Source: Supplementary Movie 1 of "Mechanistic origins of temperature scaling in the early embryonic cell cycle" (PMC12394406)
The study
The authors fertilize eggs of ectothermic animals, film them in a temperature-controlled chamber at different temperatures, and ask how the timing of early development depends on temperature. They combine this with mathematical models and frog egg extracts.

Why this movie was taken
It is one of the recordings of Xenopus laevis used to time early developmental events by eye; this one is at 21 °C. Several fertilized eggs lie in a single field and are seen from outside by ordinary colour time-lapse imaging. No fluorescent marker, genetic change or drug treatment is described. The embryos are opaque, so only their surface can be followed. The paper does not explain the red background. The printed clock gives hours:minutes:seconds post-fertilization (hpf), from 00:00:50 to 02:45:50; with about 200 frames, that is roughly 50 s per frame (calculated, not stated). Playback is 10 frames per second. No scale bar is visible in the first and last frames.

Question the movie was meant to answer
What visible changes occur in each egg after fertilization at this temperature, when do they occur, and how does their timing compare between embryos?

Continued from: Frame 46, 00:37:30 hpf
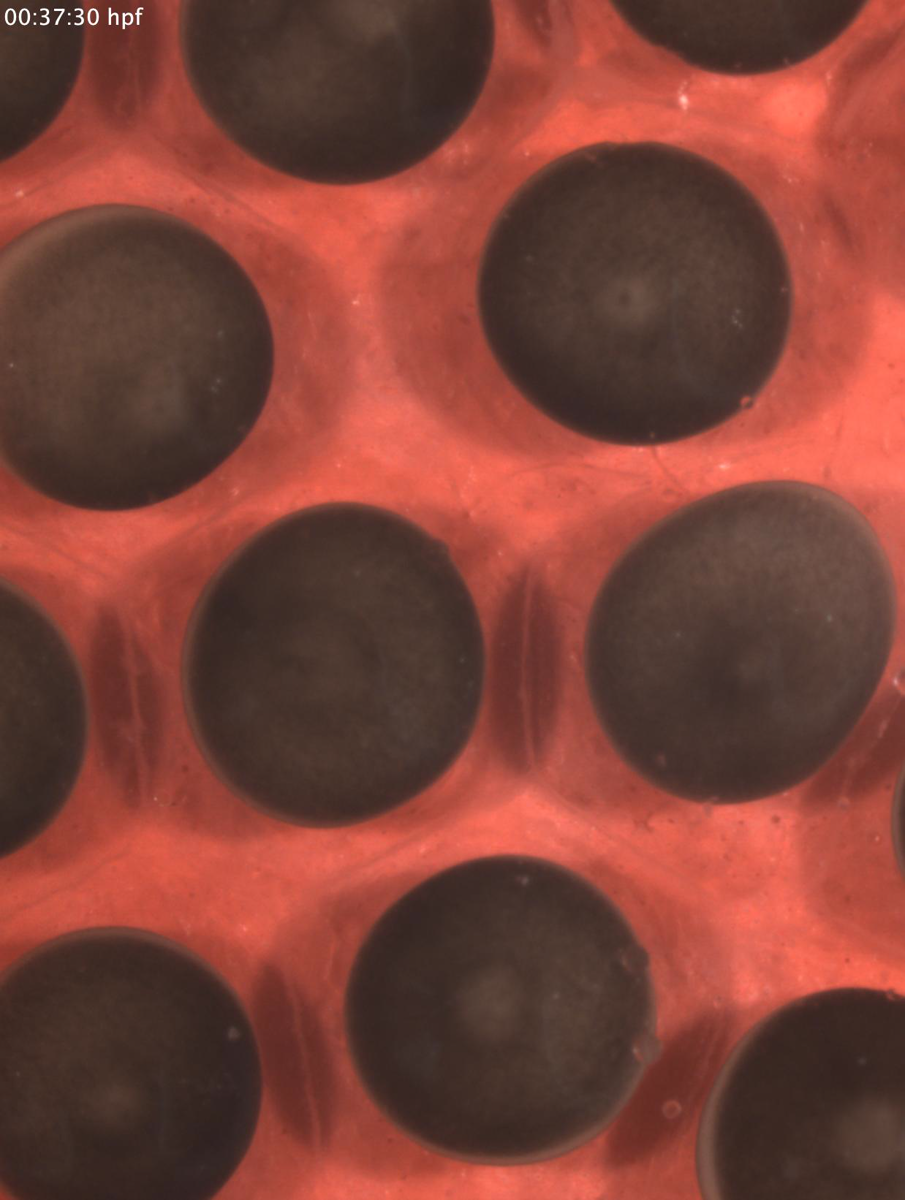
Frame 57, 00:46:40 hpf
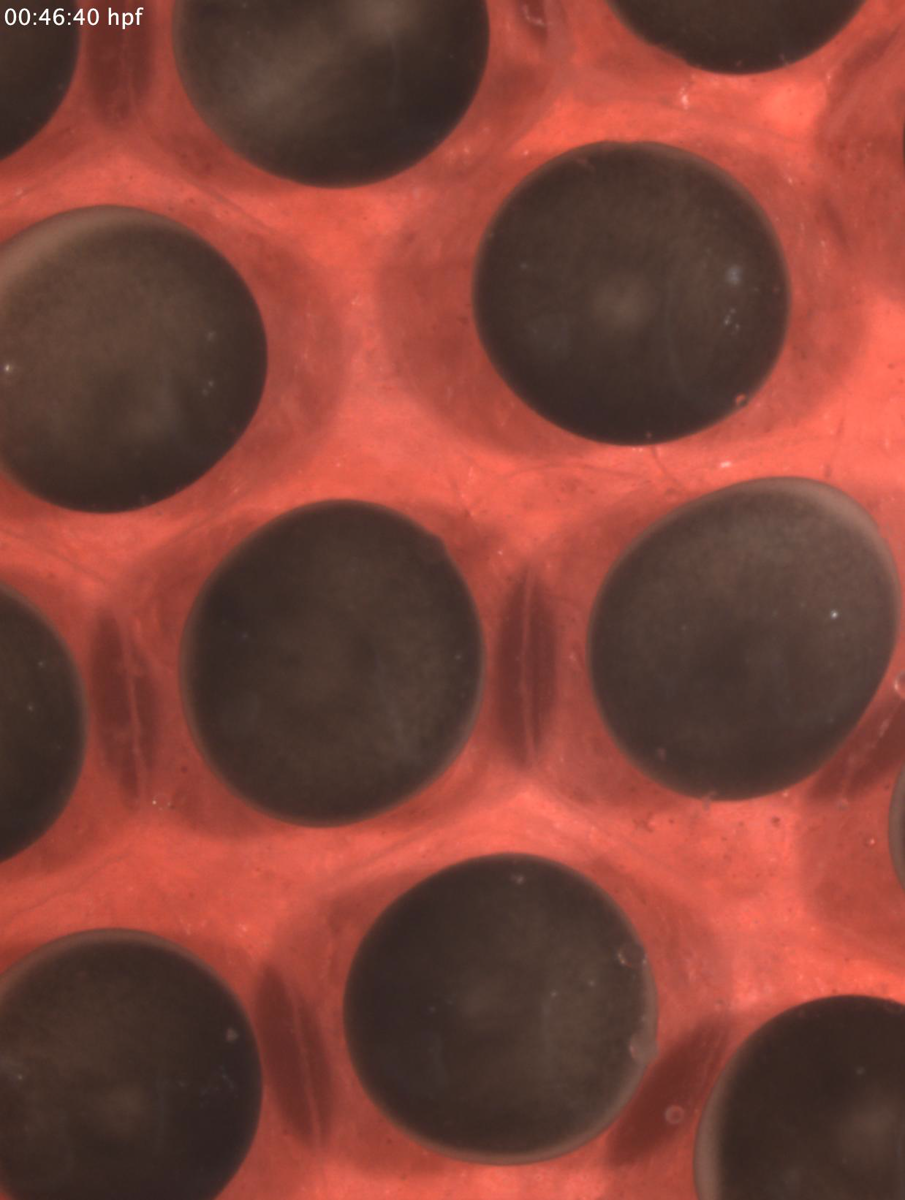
The eggs remain in first interphase, but in the top egg the animal pigment has begun to segregate. A pale band spreads from beside its maturation spot toward the margin, next to a darker territory, and the contrast across its visible animal surface rises by about two-thirds in nine minutes, against a quarter or less in three neighbours. The spot hardly moves within the outline, so whole-egg tilting is unlikely to be the main cause. Growing asters or an uneven cortical shift could be drawing pigment aside; the surface does not say which.

Elsewhere the changes are slight. A pale crescent at the rim widens gradually in the second-row left egg and in the central egg's right-hand neighbour, on one side only, unlike the all-round retreat of the activation contraction. In other work on Xenopus, the cortex turns 30–40° over the core partway through the first cycle to set up the dorsal side (PMC4684228). The timing fits, but features near the animal poles barely move, so this is at most an early or small shift, and slight tilting could look the same.

The bottom-middle egg's maturation spot blurs, the dark dot in the second-row right egg fades after about 42 min, and the right-hand neighbour's dark patch becomes diffuse, which weakens its reading as a stable sperm-entry mark. No furrow is visible.

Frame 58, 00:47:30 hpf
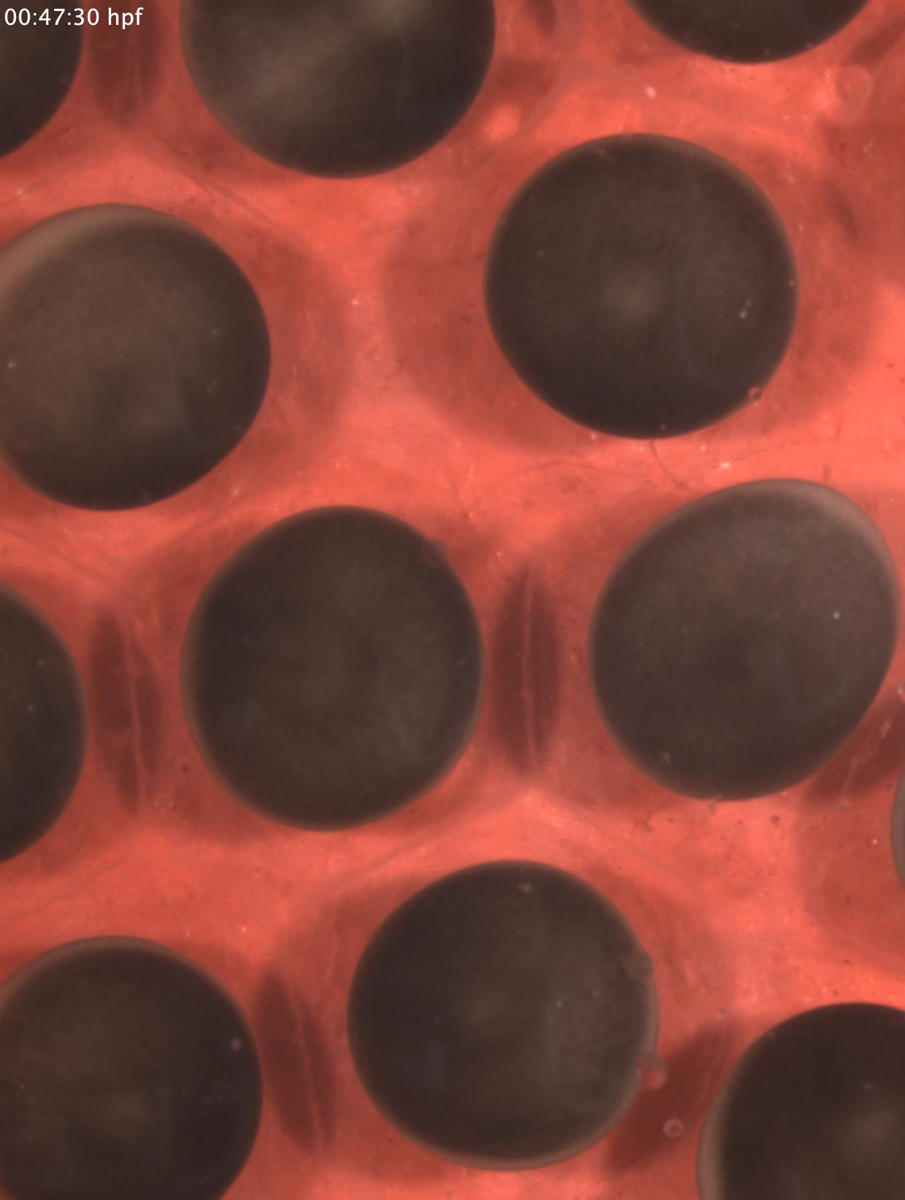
The eggs stay in first interphase with no resolvable cell-cycle event: no furrow forms, and no all-round pigment retreat appears. The upper eggs shift slightly one way and the lower ones the other, but features in the surrounding jelly shift with them. The jelly was therefore probably displaced or resettled, carrying the eggs passively.

The pale crescents in the second-row left egg and in the central egg's right-hand neighbour keep nearly the same width, and the second-row right egg's pale polar patch stays close to its centre. This neither strengthens nor weakens the case for cortical rotation. In other work, the cortex turns about 30° over a few tens of minutes, so 50 s would bring only about a degree or less, too little to separate from these small displacements. The quiet surface is compatible with DNA replication and cyclin B accumulation continuing out of sight, but it reports neither.

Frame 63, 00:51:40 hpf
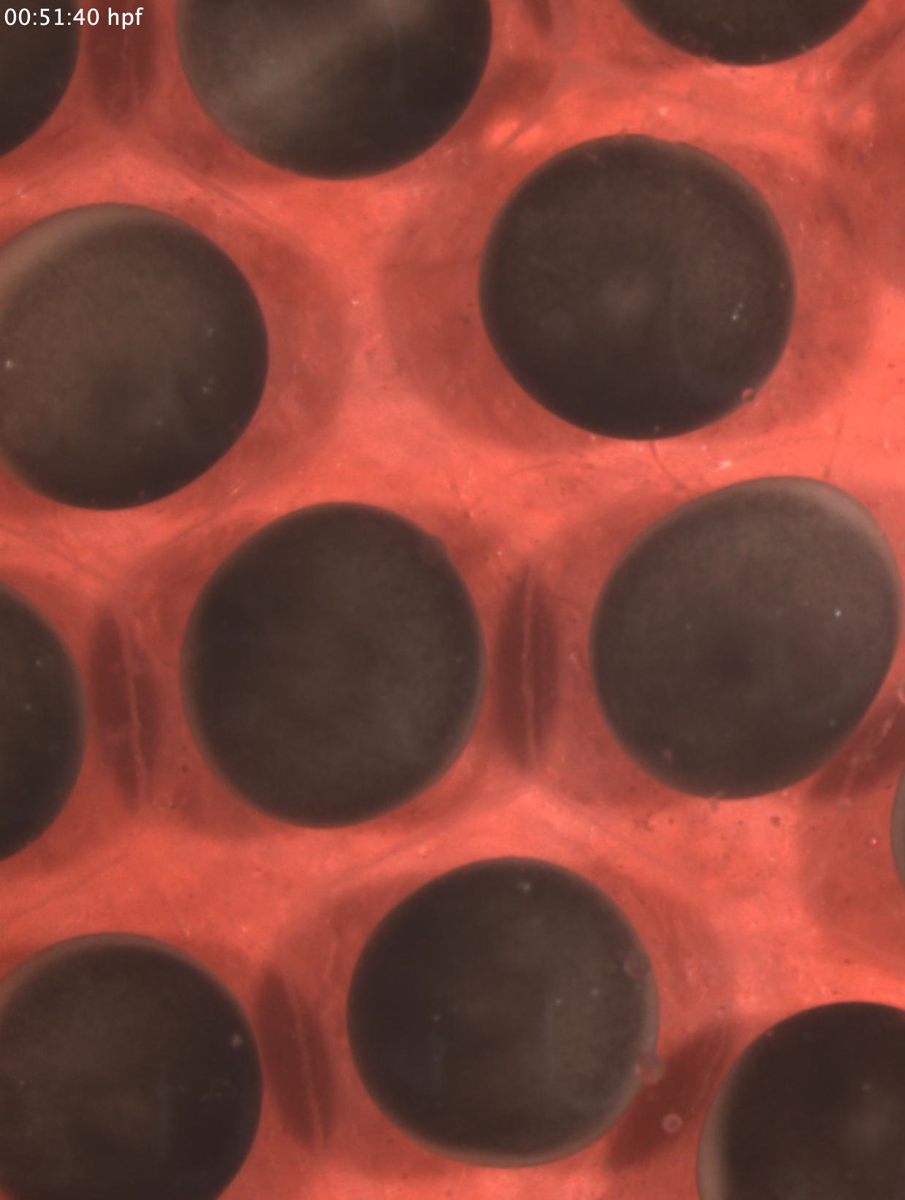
The eggs remain in the quiet part of the first cell cycle, with no furrow, no renewed all-round retreat of pigment and no lasting change in cell outline over these four minutes. The small displacements of the upper eggs carry the egg outlines and their surface marks together, so they are most simply passive drift.

The exception is the top egg, where pigment segregation continues: the pale band gains contrast against the darker territory beside it, with no matching change in its neighbours. Something local to that egg, rather than the shared surroundings, is therefore probably rearranging its cortex.

This interval gives a somewhat better test of cortical rotation than the last. At the average rate known from other work, the cortex would travel roughly 3° over the core. The second-row right egg's pale polar patch, however, stays in nearly the same place relative to the cell edge, and the crescents in the second-row left egg and the central egg's right-hand neighbour do not clearly widen. That lends no support to rotation having begun in those eggs, though these diffuse marks could hide a slow or uneven shift. Preparation for mitosis may be continuing inside, but the surface gives no sign of it.

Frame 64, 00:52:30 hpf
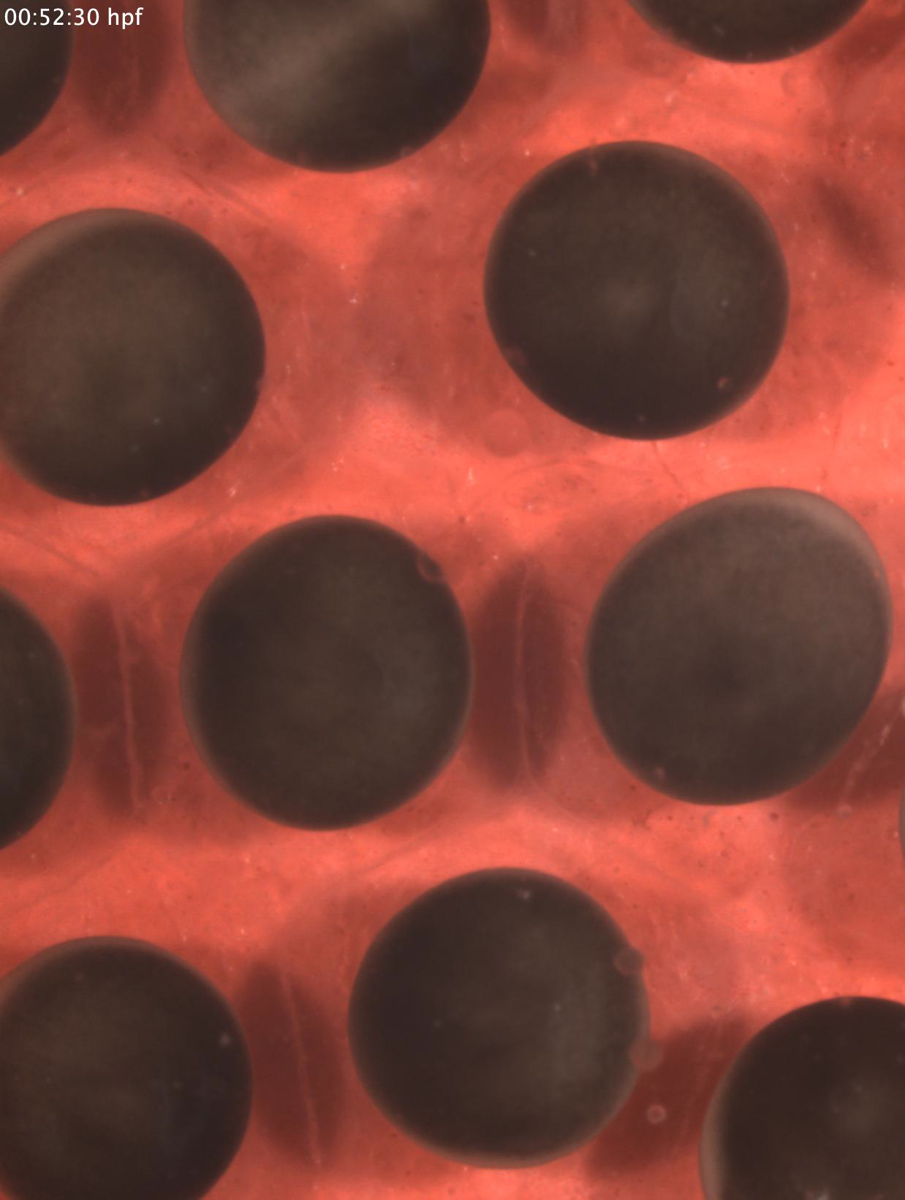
The eggs stay in the quiet first cell cycle, with no furrow or pigment wave. The outlines of the second-row right, central and bottom-middle eggs do become about 3–5% narrower within 50 s, and the central egg's right-hand neighbour about 1–2%, while the distances between egg centres hardly change. The step roughly undoes the slow spreading of these outlines since they came upright. Probably the eggs had been flattening slightly as the liquid over them thinned and liquid was then added, which would also explain why small surface reflections vanish in the same frame; a change of focus could contribute.

Real rounding as cortical tension rises could also shrink the outline. In other work, Xenopus eggs do change stiffness and height during the cell cycle, but a step this sudden and shared would be surprising. The second-row right egg's polar patch keeps its place, and the top egg keeps its pale band and dark territory, so the change carries no news of cortical rotation or approaching mitosis.

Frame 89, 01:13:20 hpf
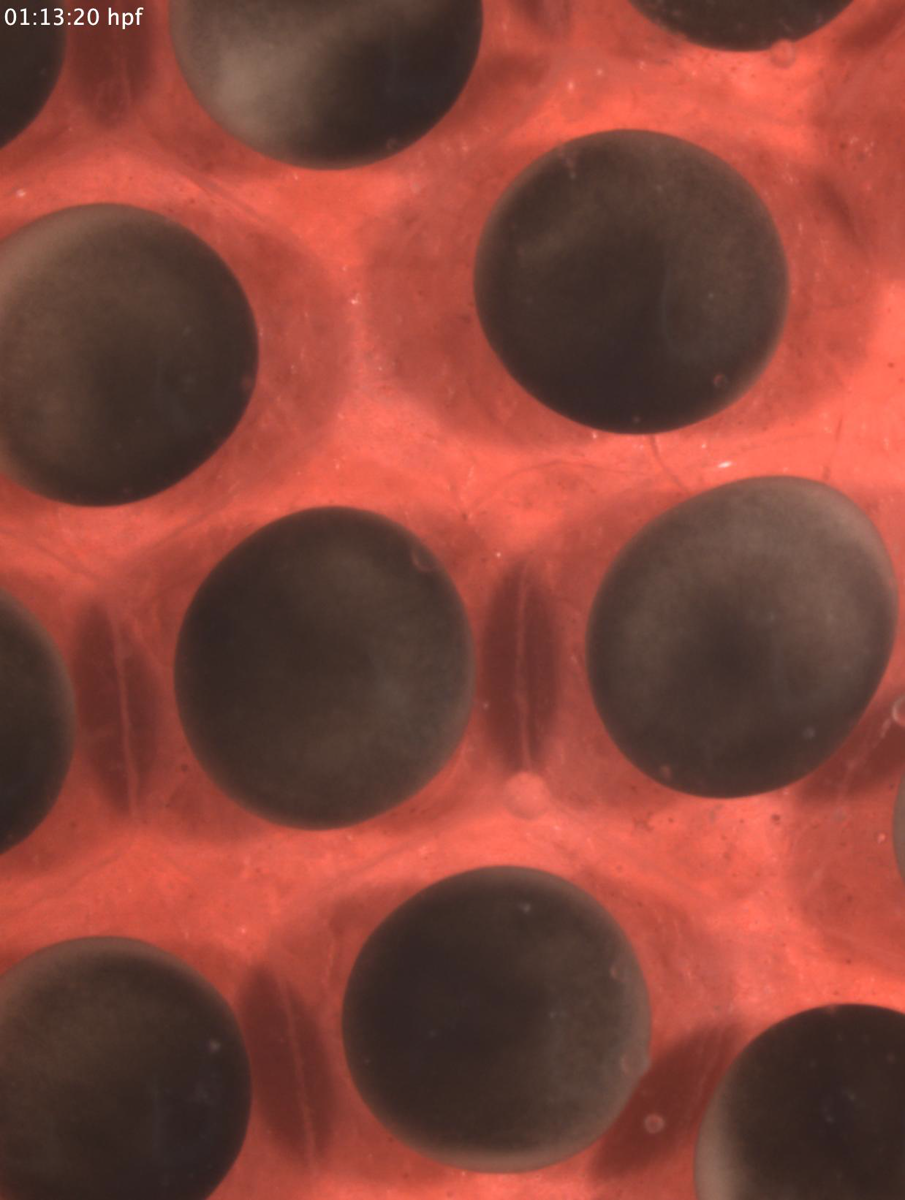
The eggs are still uncleaved, but their animal surface is reorganising as the first cycle nears mitosis: pigment gathers toward one part of the cap and leaves another paler. The top egg shows this most strongly, its pale band growing into a broad pale sector beside a dark territory. The second-row right, central and bottom-middle eggs follow more weakly, each with one side becoming paler. In the second-row right egg, the pale polar patch fades over the first ten minutes, and by 1 h 10 min pigment forms a dark centre flanked by paler zones. The central egg's right-hand neighbour likewise has a dark centre within a paler surround. Cortical flow or animal cytoplasm rearranging around the growing asters and spindle could do this, but neither is visible.

The pale sides face different directions. That modestly revives the case for cortical rotation, whose direction in other work depends on sperm entry and which leaves the future dorsal side lighter (shown in X. tropicalis, PMC4684228), although tilting could look similar.

Several outlines widen gradually by about 3%, as if the eggs were flattening slightly again, so this is not a sign of the cell cycle. With no furrow yet at 1 h 13 min, cytokinesis has not visibly begun.

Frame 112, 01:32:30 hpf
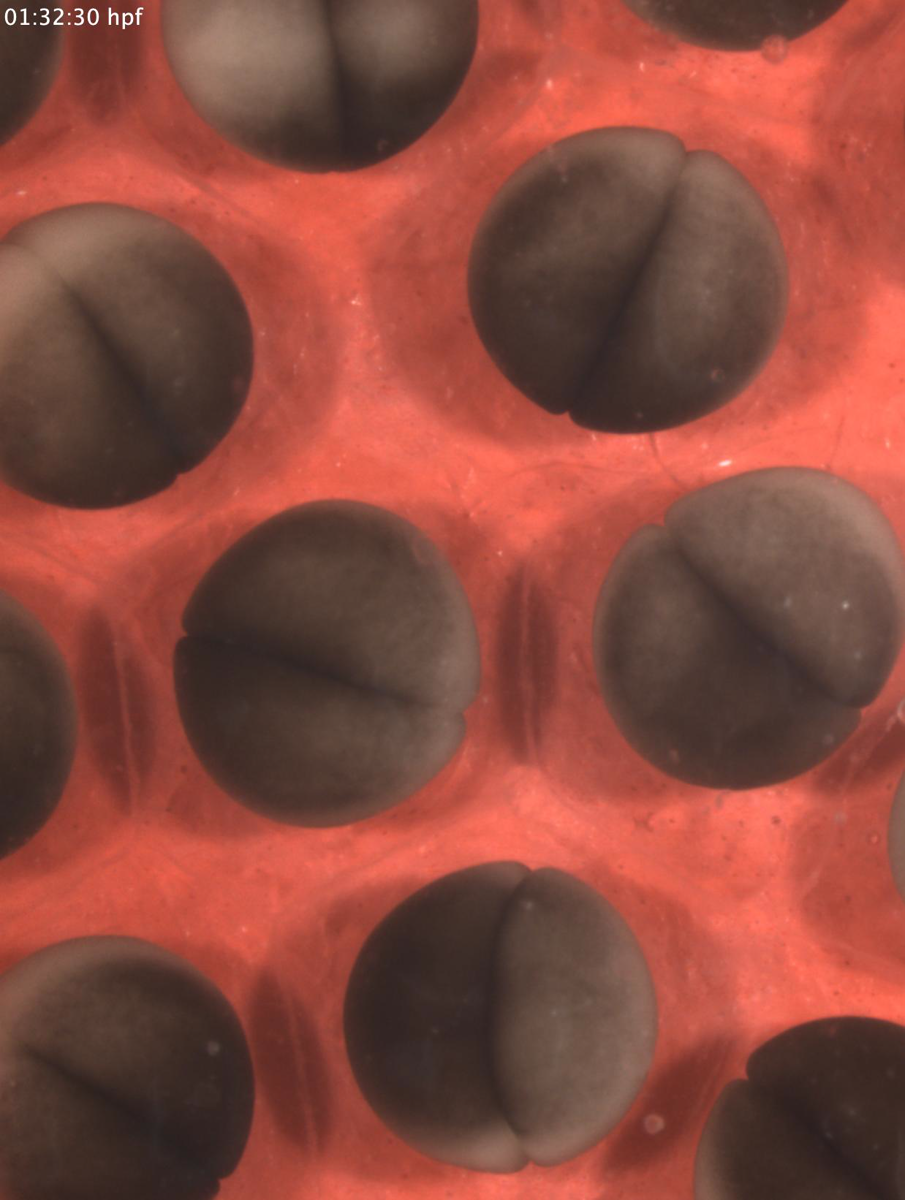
The eggs are dividing for the first time: each cell has left mitosis and furrows across its animal side. The top egg has a dark groove at 1 h 16 min, and a fine crease opens in the second-row right egg by 1 h 17 min and the bottom-middle egg by 1 h 18–19 min. The second-row left and central eggs follow, faintly, at about 1 h 19–20 min, the lower-left egg by about 1 h 21 min, and the central egg's right-hand neighbour only at about 1 h 23–24 min. Eggs that activated almost together thus spread over about 8 minutes, probably reflecting differences in first-cycle length. The neighbour's earlier dark centre evidently did not mean it was ahead.

In other work, falling Cdk1 activity and overlapping anaphase asters activate RhoA, which builds the contractile actomyosin band. Here grooves start within the pigmented cap, lengthen within minutes and then notch the margins, unevenly in the central egg. In the bottom-middle egg the furrow runs along the border between the darker and paler parts of the cap, so its two daughters inherit different amounts of pigment. By 1 h 32 min the outlines are nearly stable, and no second furrow appears; vegetal closure is hidden, so cytokinesis may still be incomplete.

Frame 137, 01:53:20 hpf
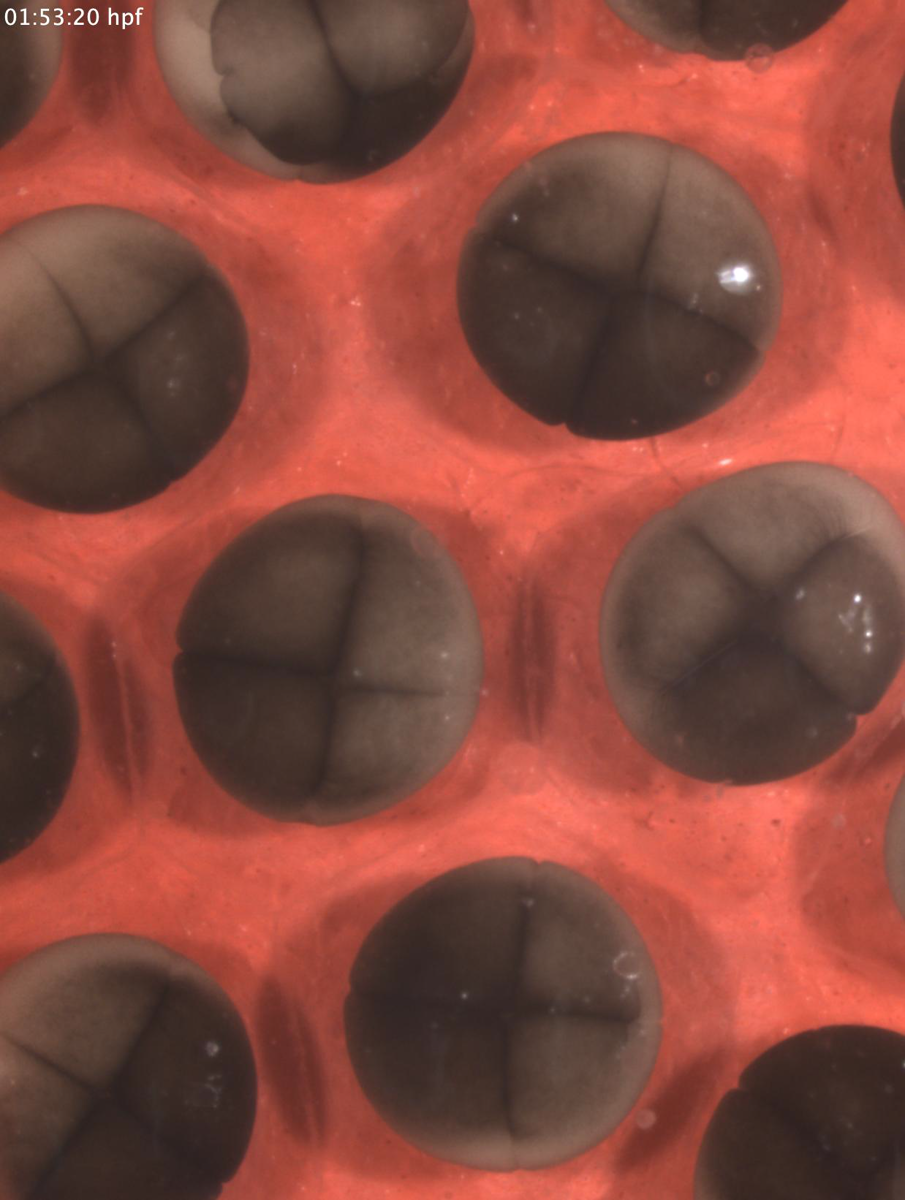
The embryos complete a much shorter second cycle and divide again, in most cases at right angles to the first furrow, making four cells. In other work, each daughter's asters separate parallel to the first furrow, which places the new spindle and furrow perpendicular to it.

The first grooves' rim notches soften as sister cells press together, then new furrows appear: in the top embryo at about 1 h 41–42 min, near the margin of one half of the bottom-middle egg by 1 h 43 min, in the second-row right egg by 1 h 46 min, in the second-row and lower left eggs at about 1 h 47–48 min, in the central egg by 1 h 49–50 min, and in its right-hand neighbour at about 1 h 50–51 min, with cortical folds later suggesting contractile tension. The neighbour remains last, so much of its delay was probably inherited from the first cycle. Furrows return after roughly 24–30 min, against about 76–84 min for the first cycle. In other work, this shortening reflects a lower balance of Wee1 over Cdc25, so that less Cdk1 is held inactive (PMC3921120).

The top embryo divides differently. In one half a curved, ragged furrow runs alongside the first and bounds a pale marginal zone, while in the other a furrow crosses nearly at right angles, as if the spindles were set at different angles or were more than two; cropping leaves the cell number unclear. The lower-right egg's second furrow is not clear.

